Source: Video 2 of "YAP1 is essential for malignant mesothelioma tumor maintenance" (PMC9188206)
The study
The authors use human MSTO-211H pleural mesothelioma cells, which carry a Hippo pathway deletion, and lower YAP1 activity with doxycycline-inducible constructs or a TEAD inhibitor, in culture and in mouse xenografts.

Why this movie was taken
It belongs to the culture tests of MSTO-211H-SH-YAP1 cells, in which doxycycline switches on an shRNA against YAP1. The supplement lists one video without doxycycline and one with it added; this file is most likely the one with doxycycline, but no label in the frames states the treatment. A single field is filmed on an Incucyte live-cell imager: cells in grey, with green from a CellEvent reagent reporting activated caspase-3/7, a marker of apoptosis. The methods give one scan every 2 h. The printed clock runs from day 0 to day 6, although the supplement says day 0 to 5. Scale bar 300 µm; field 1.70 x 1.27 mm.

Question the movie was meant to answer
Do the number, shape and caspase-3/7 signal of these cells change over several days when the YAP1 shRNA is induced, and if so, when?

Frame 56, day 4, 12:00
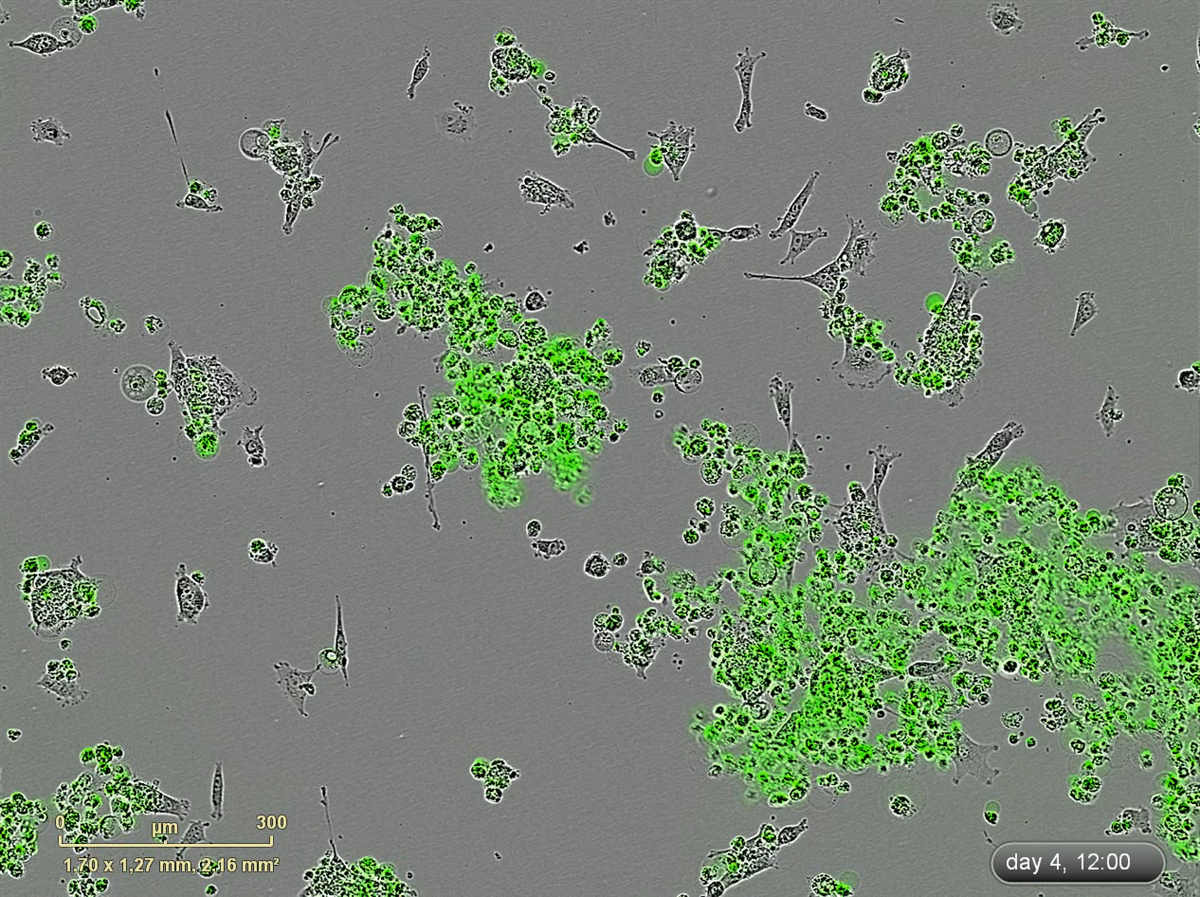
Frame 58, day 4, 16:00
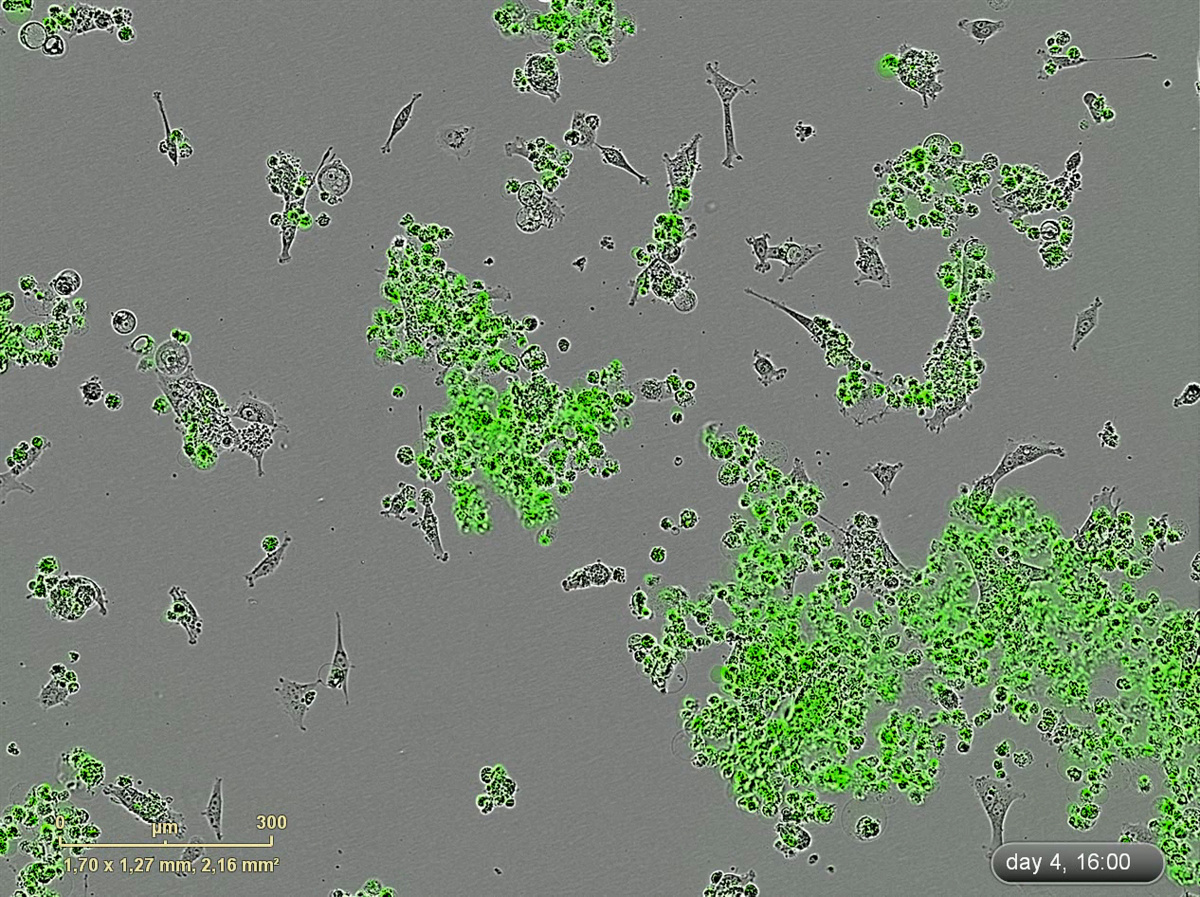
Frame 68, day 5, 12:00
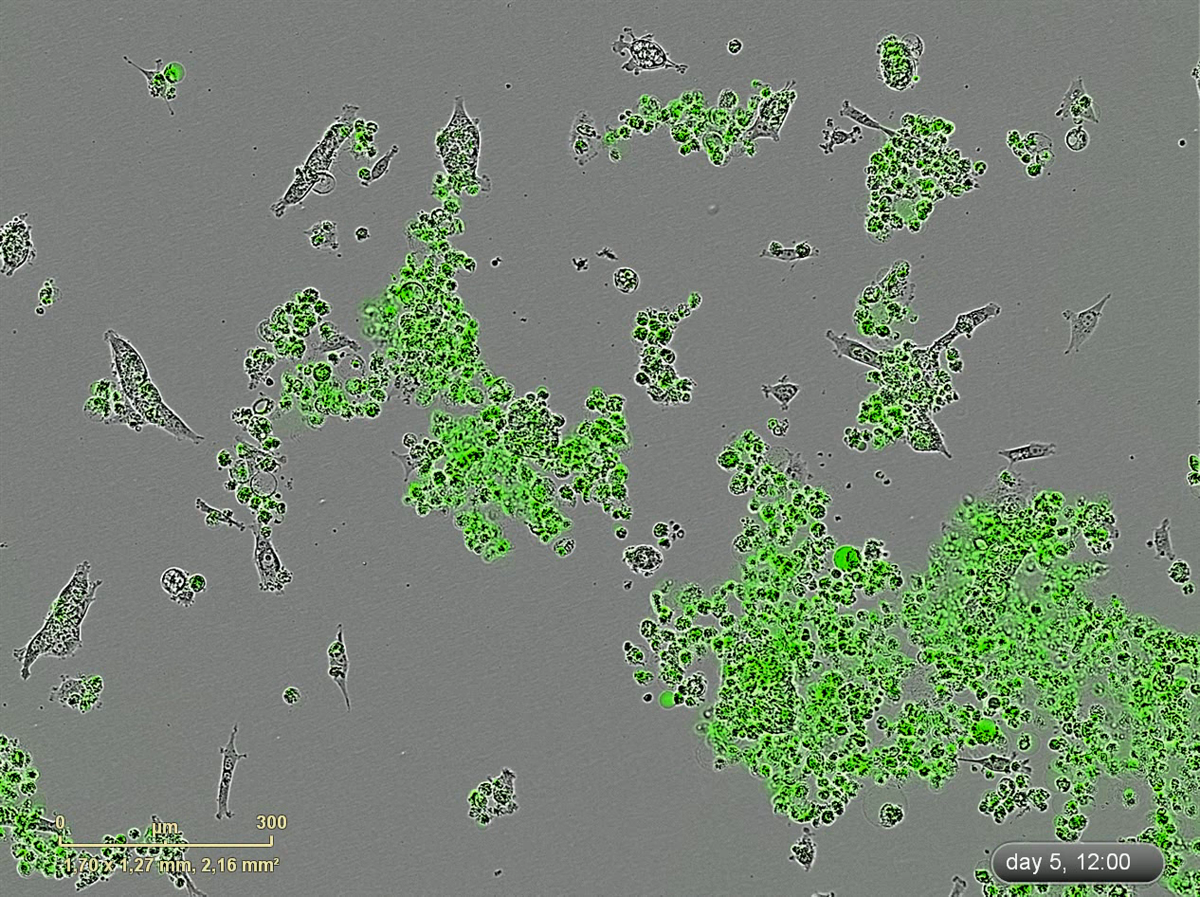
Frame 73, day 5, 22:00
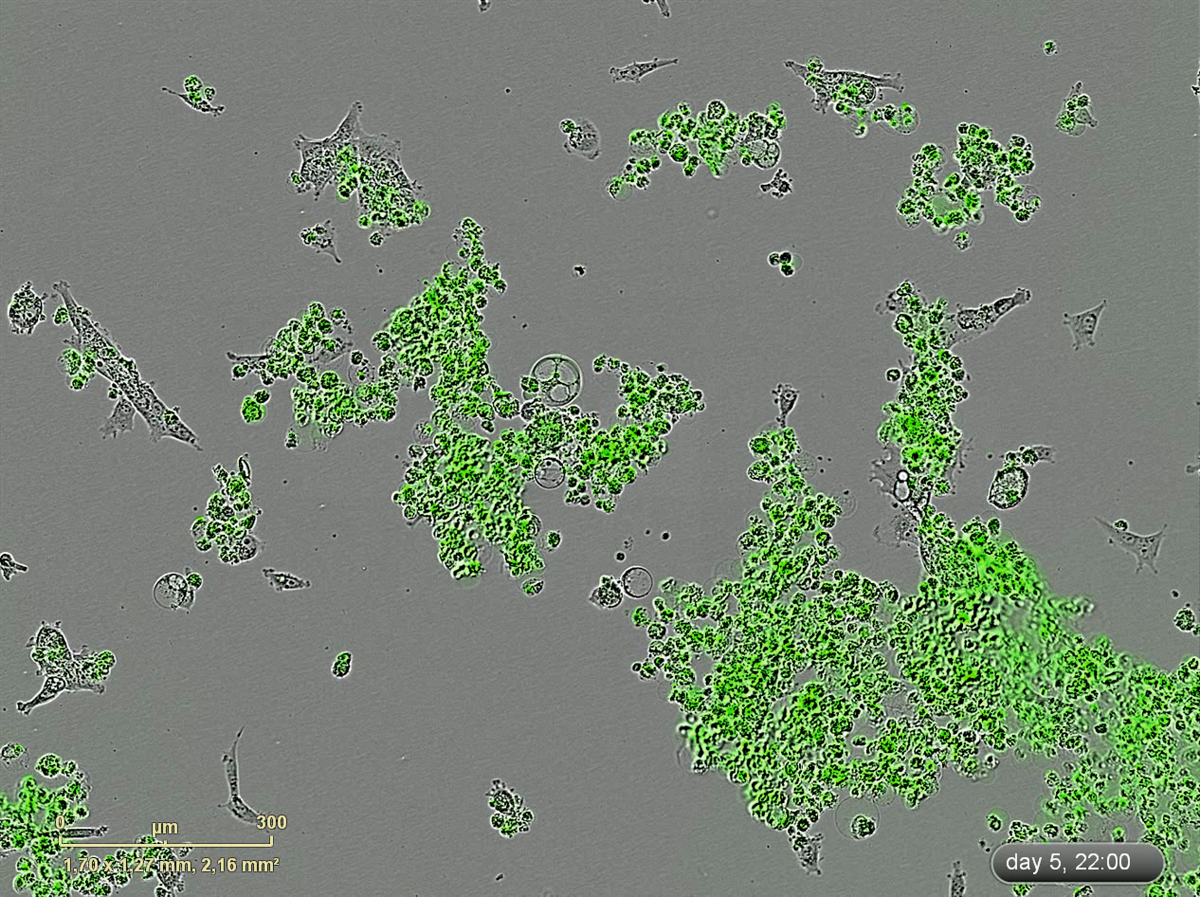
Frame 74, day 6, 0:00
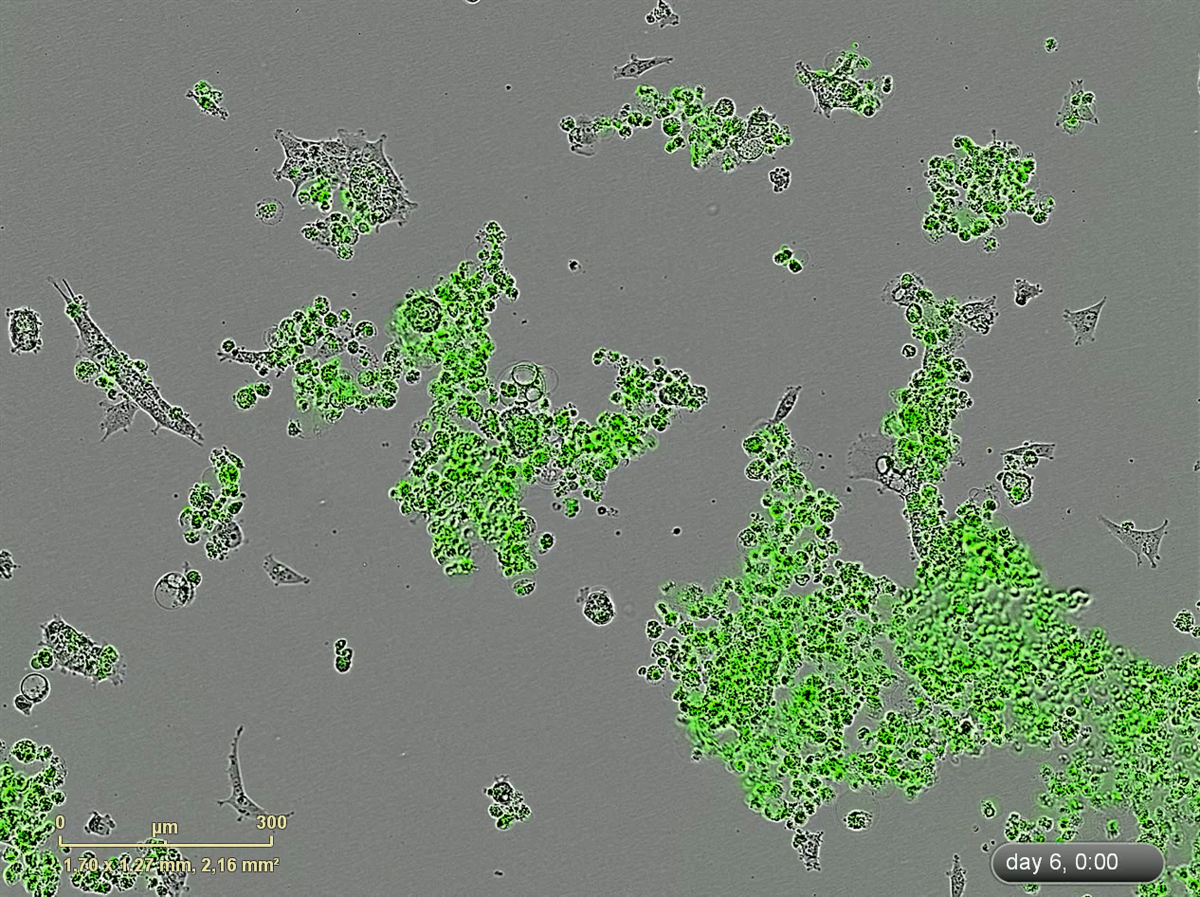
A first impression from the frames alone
Two neighbouring spindle cells are replaced by one broad polygonal cell. Seen: frames 69 and 71 show two separate spindles on bare substrate, closer together in frame 71. In frames 73 and 74 one broad, three-cornered cell lies between their former positions, without obvious caspase signal, and no second cell is evident nearby. Inference: they may have fused, or one may have detached, crawled under the corpses, or been overlapped while the other spread. Fusion or giant-cell formation is not in the notes and could help explain non-proliferating survivors and outsized balloons.

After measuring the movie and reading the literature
Two surviving cancer cells join outlines; fusion unproven
Late in the film two surviving mesothelioma cells crawl together and within two hours share one smooth outline, but cells in this film also touch and part again, so true fusion is not shown.

The decisive test cannot be run: there is no membrane, cytoplasmic or nuclear label, and the film stops 4 h after the event. Fusion therefore stays undecided for this single pair.

Almost all cells in this probably doxycycline-treated field are dead and green by day 5, with a few spread survivors. Two spindles crawl out of the debris at different times, approach over frames 69-71, and touch tip to side at day 5, 18:00. Two hours later, in frame 72, they share one outline with a smooth concave upper edge. This settles one alternative: neither cell left. The tail carrying an attached corpse and the opposite pole both stay in place, and the joined area stays near the pair's total, 4746 um2 before and 4223-4488 um2 after. The field shifts by only 0.3 px between frames 71 and 72. Frame 75 is a copy of frame 74.

No continuous border is seen in 3 of 3 joined frames. That does not prove fusion, because borders here can fade and return. Of 3 other contacts followed closely, one pair had a faint or absent border in frame 54 and a clear one in frame 55; one pair overlapped in frame 63 and was apart in frame 64; one body parted into two between frames 73 and 74. The count also cuts the other way: only 1 of the 3 lacked a clear border while joined, and that pair showed no border again in frame 56 and was not seen to part. These contacts were chosen by eye. A border-contrast score failed its control and counts for neither side.

In the untreated film cells share smooth outlines too, and a broad cell with two clear nuclei is there by day 1. How it arose is unknown. Nothing here ties the joining to YAP1 loss.

The paper reports apoptosis and viability; I found nothing on fusion or multinucleation in the searched text, Fig. 4 or the supplement. The nearest study, live imaging of sarcoma cells, found failed cytokinesis to be the usual route to multinucleation and saw a single apparent fusion. Fusion as a route to giant cancer cells is already reviewed, and low YAP1 accompanies fusion in trophoblasts.

My judgement: tight contact or overlap about 65%, fusion about 30%. That fusion explains non-proliferating survivors or outsized balloons is untested. Deciding would need two-colour mixing and a nuclear dye, imaged every few minutes, with and without doxycycline.

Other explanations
1. True cell-cell fusion, about 30%. For: outline single within 2 h, no continuous border in 3 of 3 frames, area about the sum of the two, both original poles kept; 2 of 3 comparison contacts did keep a boundary. Against: 1 of 3 comparison contacts had a faint or absent border and yet a clear one 2 h later; nuclei unreadable, no label, only 4 h follow-up.
2. One cell left, died or crawled beneath corpses while the other spread, about 3%. Against: tail and right pole both persist in frame 72, area is kept, no new corpse alongside.
3. Splice, drift or focus artefact, under 2%. Frames 71-72 align within 0.3 px and the neighbouring solitary cell continues normally.
A sister-cell origin of the pair is not excluded; it would bear on why they join, not on whether they fused. They emerge from the debris separately.

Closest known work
Nearest: PMC2669054 (passages read): live imaging at 15-min intervals of myxofibrosarcoma lines; almost all multinucleated cells came from failed cytokinesis and only one cell seemed to fuse. Same: label-free film of tumour cells with an apparent single fusion. Differs: finer timing, other tumour, no YAP1 knockdown. Left as new: only a candidate, unproven event in a mesothelioma line under YAP1 knockdown.
PMC8435787: review naming cell-cell fusion as a route to stress-induced polyploid giant cancer cells, shown by mixing two fluorescent labels.
PMC6199859: staurosporine makes flat polyploid A549 cells, filmed; passages read do not show fusion.
PMC9515983: lower YAP1 accompanies trophoblast syncytium formation; a professionally fusing cell type.
PMC7860123: in Drosophila wounds integrin and FAK are required for Yki-induced endoreplication and for cell fusion, which gives no support to YAP loss causing fusion.
Abstract openings only: PMC6406489 and PMC6412741, breast cancer hybrid formation described as rare.
Searches for mesothelioma fusion or polyploid MSTO-211H cells returned no match; these match titles and abstracts only.

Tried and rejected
A border-contrast score along chords between two presumed nuclei failed its own control: masks leaked into background in many cases, and single cells (5.9-23.2) overlapped known two-cell contacts (18.5-29.3) and the target (16.6, 5.9, 11.5). Taken at face value the target sits lower than the known contacts, which would go against my reading, but I use it neither way. The area segmentation in that call also leaked for most frames; only a check areas are used. The idea that joining is special to doxycycline was dropped because the untreated film shows joins and a cell with two nuclei. No event rate was counted in either film: 2-h sampling makes identity ambiguous in crowded areas.

